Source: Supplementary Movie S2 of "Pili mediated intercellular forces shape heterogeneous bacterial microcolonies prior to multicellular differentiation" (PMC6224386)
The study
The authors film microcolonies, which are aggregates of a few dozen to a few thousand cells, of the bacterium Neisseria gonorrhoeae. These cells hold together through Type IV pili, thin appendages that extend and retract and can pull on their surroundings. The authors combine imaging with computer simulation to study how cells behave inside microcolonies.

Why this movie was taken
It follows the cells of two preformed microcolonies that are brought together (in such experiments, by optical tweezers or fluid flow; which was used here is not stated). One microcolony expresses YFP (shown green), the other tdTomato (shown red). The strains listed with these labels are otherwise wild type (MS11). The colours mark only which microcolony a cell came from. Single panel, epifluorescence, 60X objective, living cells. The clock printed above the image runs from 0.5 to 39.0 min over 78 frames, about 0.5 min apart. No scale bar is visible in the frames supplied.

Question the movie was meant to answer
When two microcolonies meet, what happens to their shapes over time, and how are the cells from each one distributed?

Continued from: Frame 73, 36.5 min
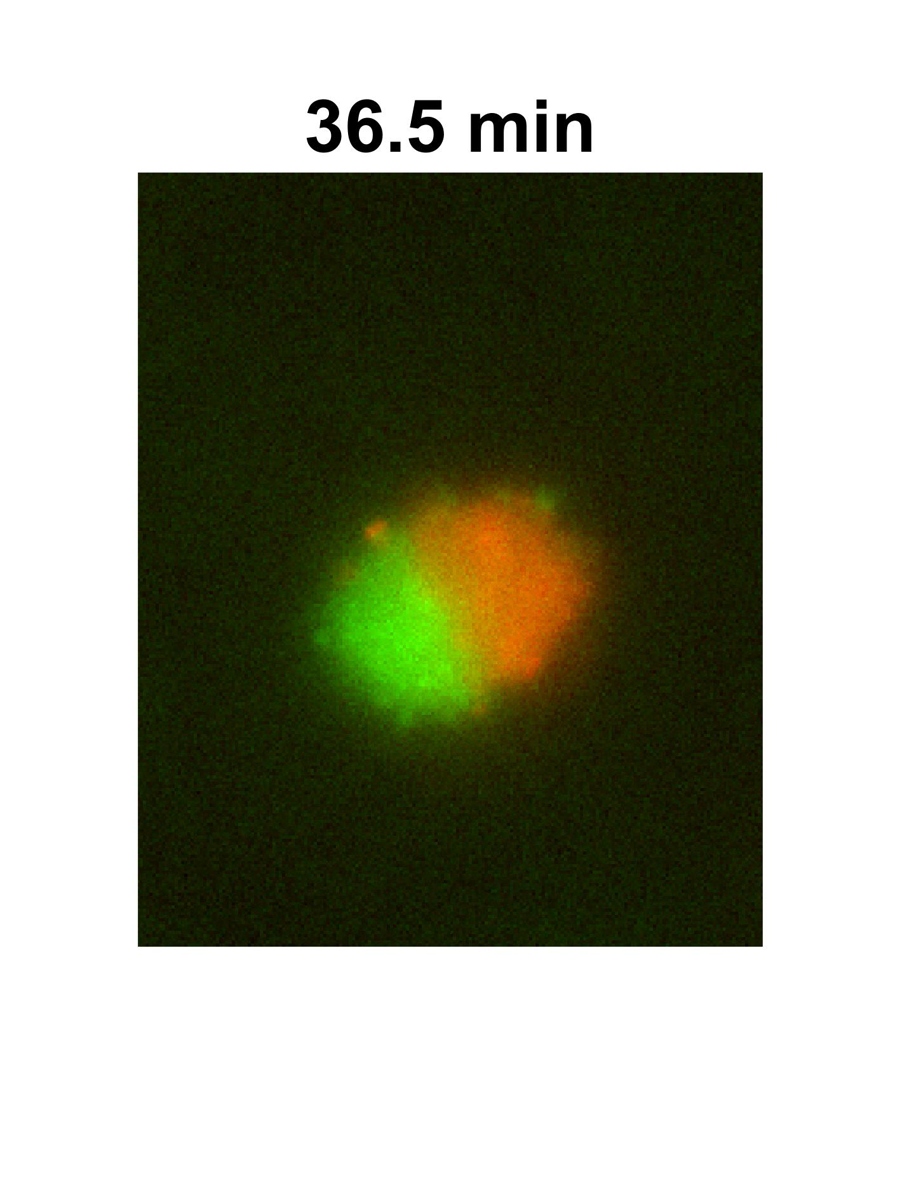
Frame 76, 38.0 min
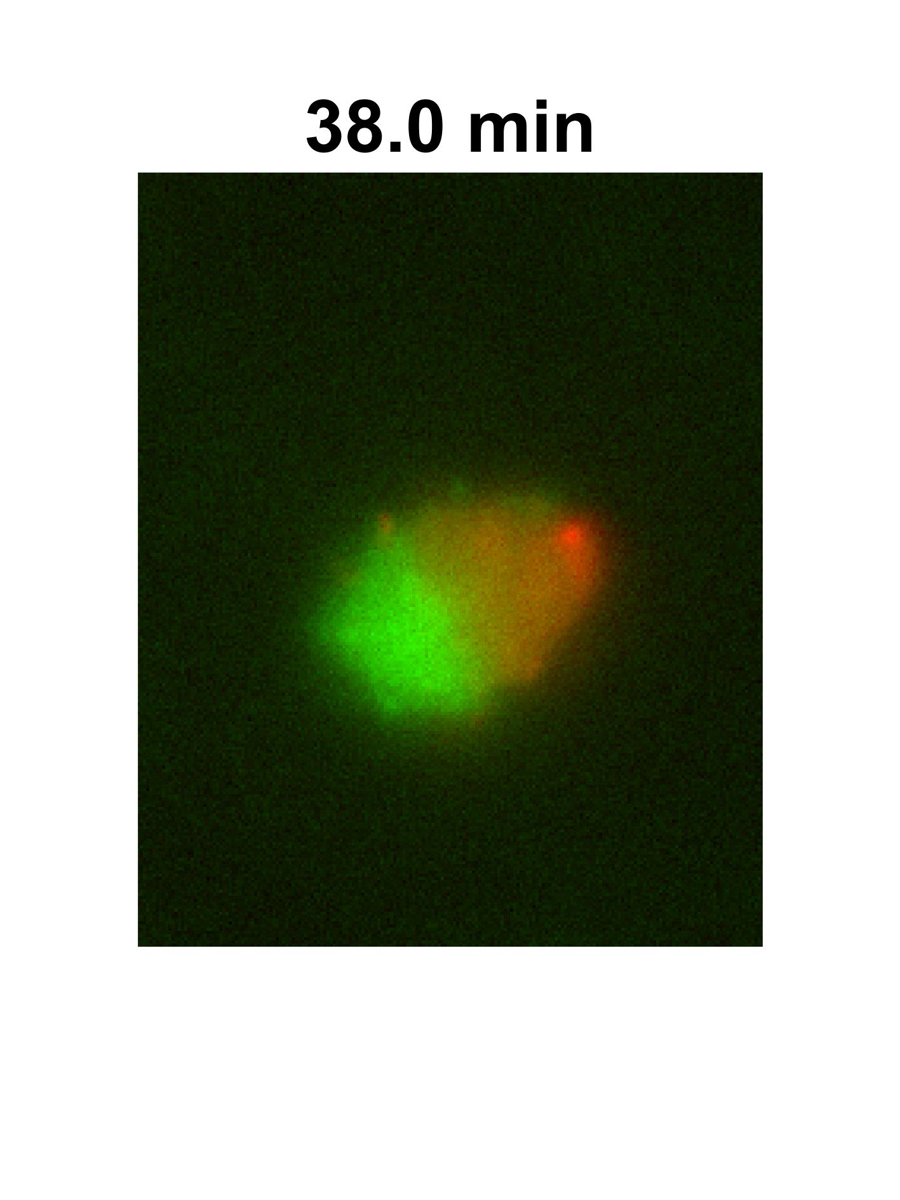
The merged aggregate has probably captured a small group of free tdTomato cells, so its surface still recruits cells late in the movie. Between 37.5 and 38.0 min a bright tdTomato cluster appears on the tdTomato colony's far rim, just above the blunt protrusion, with a tail along that rim. A faint tdTomato glow at the field's edge at 37.5 min may be the group approaching. Pili could have bound it on contact, although it might only overlap the rim in depth. Its brightness fits cells bleached less outside the illuminated field, supporting my photobleaching reading. The older tdTomato cells dim together with the background, suggesting display rescaling rather than cell loss or mixing.

The tdTomato speck on the YFP shoulder swings upright and shifts about its own length toward the junction by 37.5 min, then stays attached, consistent with a tethered cell or pair pulled by pili. YFP buds on the far end and lower rim blunt into corners, while the main boundary stays in place.

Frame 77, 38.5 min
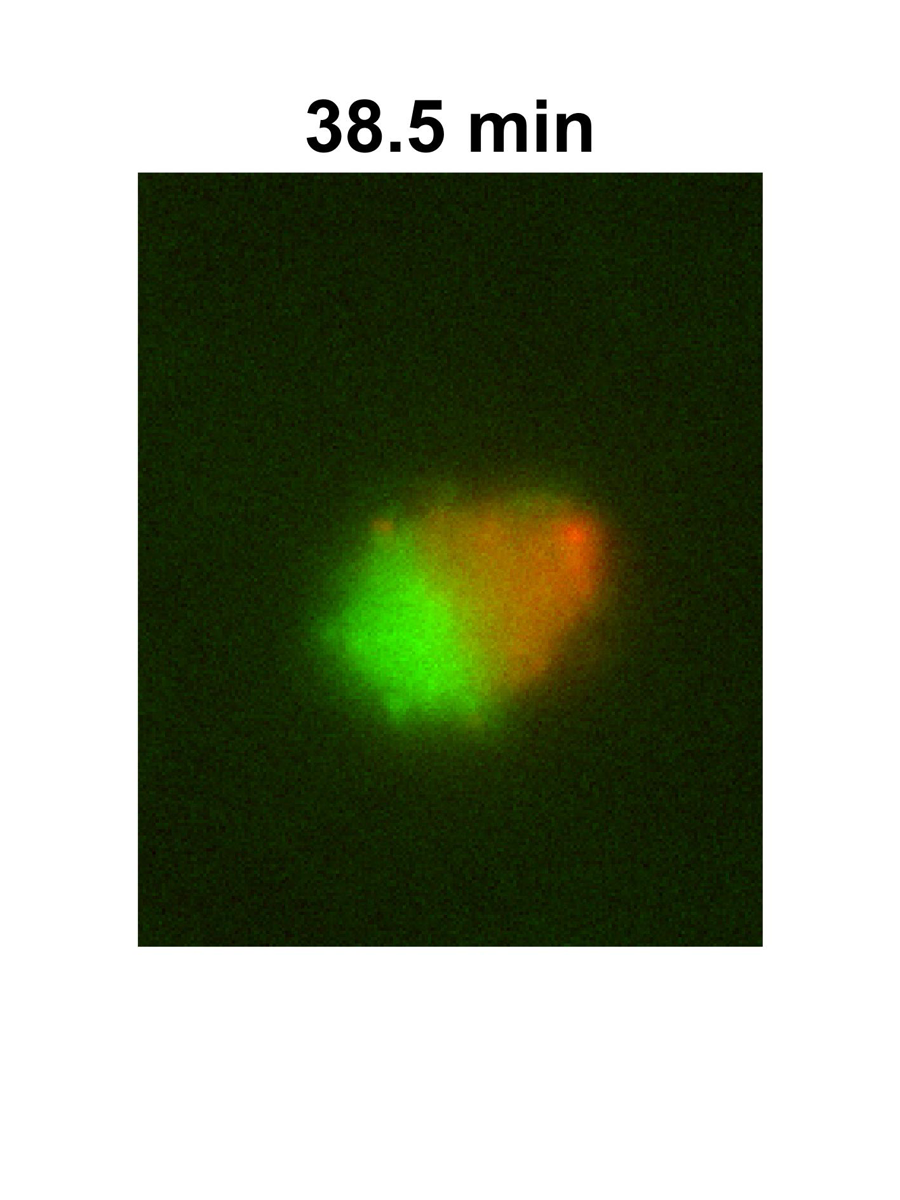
The captured tdTomato group is probably now held by the aggregate: its bright core stays at the same place on the tdTomato colony's far rim, with its tail still along the rim. A group drifting past in depth would more likely have moved on in half a minute, so this favours pilus bonding, though one interval cannot rule out overlap. The older tdTomato cells and the background brighten together while the group stands out less, which supports display rescaling as the cause of their earlier dimming.

The tdTomato speck on the YFP shoulder swings from upright to lying flat without leaving, as expected of a cell pair pivoting on a few pilus bonds. YFP points reappear at the far end and lower rim, so the blunting I noted was reversible, through fluctuating pilus pulling or focus. The main boundary does not shift, so the cells remain largely on their own sides. The outline does change from its state just before the group arrived: the newcomers make the aggregate about 8% longer, so its width falls from about 77% to 69% of its length. Recruitment can thus undo some of the slow rounding.

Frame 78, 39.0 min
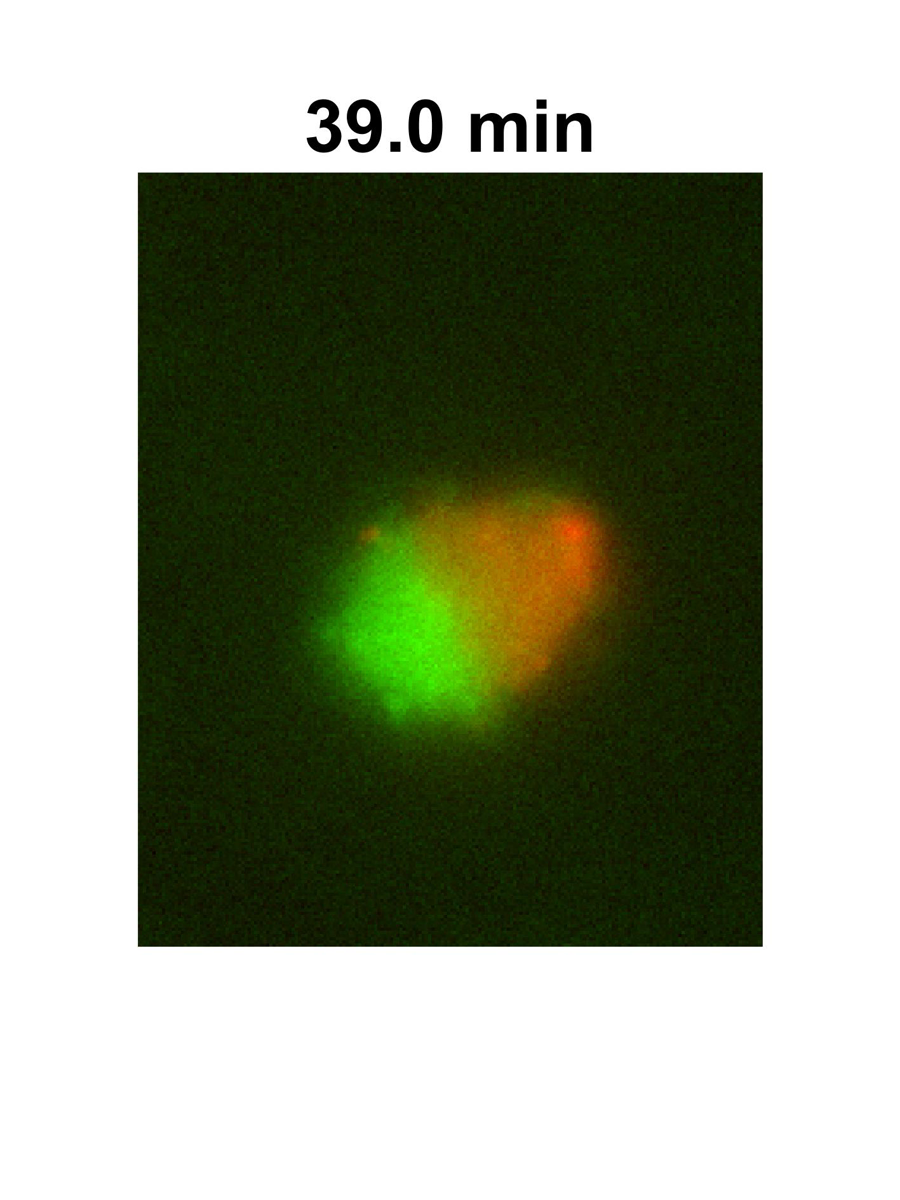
The aggregate ends the movie with a mobile surface and a boundary between its two populations that hardly moves. The tdTomato speck on the YFP shoulder slides part of its own length down the flank, away from the junction, and tilts roughly in line with the rim. This reverses its earlier shift toward the junction, so the cell or pair is probably being pulled first one way and then another as its few pilus bonds break and re-form. The captured tdTomato group keeps its place for a second interval, making chance overlap in depth less likely and pilus bonding more so. The YFP image shown is the one from 38.5 min, so nothing new can be said of the YFP rim.

About 36.5 min after contact, the two colonies share one elongated outline that had been rounding slowly until the group arrived, yet their main boundary is still coherent. Surface cells evidently rearrange within a minute, whereas cells inside rarely cross to the other side. In simulations, cells at the surface have fewer pulling pili, with shorter-lived bonds, than cells in the bulk (PMC8132470), which would produce this difference. It suggests a very viscous, unevenly mobile material, although blur could hide limited mixing near the junction.

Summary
Gonococcal microcolonies cohere through Type IV pili that, from other work, bind, retract and release repeatedly, making the aggregate an active, viscous material. From 0.5 to 2.0 min, two compact, nearly round colonies both moved toward each other by an undetermined means; the YFP image refreshes only once a minute, so apparent pauses of that colony are not real. By 2.5 min they had joined along a broad front, probably bonded by pili. The junction's notches then filled unevenly, and by about 23.5 min both populations shared a nearly continuous, elongated outline. Rounding was quick at first, stalled from about 8 to 18 min, then resumed slowly: width relative to length was about 63% at contact, 70% at 13.5 min, 71% at 23.5 min and 77% at 37.5 min. Surface cells kept moving: buds and protrusions formed, blunted and re-formed within minutes, and small groups of cells moved along the rim or appeared on it. The main boundary turned by about 15° in the first 11 min after contact, then kept its direction and stayed coherent to the end. Probably, surface cells move easily because few bonds hold them, whereas interior cells are caged by many. Around 38.0 min, the aggregate probably captured free tdTomato cells. The gradual dimming of tdTomato up to about 24 min probably reflects photobleaching; its later dips follow display rescaling.

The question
The movie answers this partly. For shape, the two round colonies (0.5 min) become a notched pair (2.5 min), then a body with a nearly shared outline (23.5 min) that goes on rounding slowly (37.5 min), while the front between them lengthens by about two-fifths. They have not become a sphere: the outline is still elongated and angular at 39.0 min, lengthened again by the newly captured group, so the final shape is unknown. For distribution, the answer is clearer: most cells remain on their side of origin, as the coherent boundary at 2.5, 13.5, 31.5 and 38.5 min shows. Only a few appear on the other colony's surface, some of them from before contact. The boundary softens a little over the first 20 min and then no further, so limited mixing or blur at the junction cannot be told apart. One pair cannot show how general this is, although in the companion movie of self-assembling microcolonies a pair that has merged is also still elongated 25 min later.

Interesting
First, the surface changes within a minute or so while the boundary lasts over 36 min. In the last third of the movie, the fine brightness pattern inside the tdTomato half also persists over 10 min about twice as well as the pattern along its rim. This could mean a mobile outer layer around a caged core, as simulations with fewer active pili per surface cell predict (PMC8132470). I am moderately confident, since focus changes mimic some rim events and the labels do not show exchange within one colony. Confocal tracking of sparsely labelled cells could measure mobility against depth, and pilT mutants would test whether retraction drives it.

Second, neither population engulfs the other; the boundary stays fairly straight. This fits similar cohesion in both, but slow relaxation could also prevent engulfment, so confidence is low to moderate. Pairing colonies that differ in pilus number or binding strength, filmed for hours, would separate these.

Third, a tdTomato group appears on the far rim around 38.0 min and stays through 39.0 min, and a single bright cell or pair joins the YFP shoulder by 35.5 min, suggesting that mature aggregates still recruit cells. Confidence is moderate: the group is seen in only three frames, and overlap in depth remains possible. Adding freshly labelled piliated and non-piliated cells during three-dimensional imaging would test capture and whether newcomers move inward.

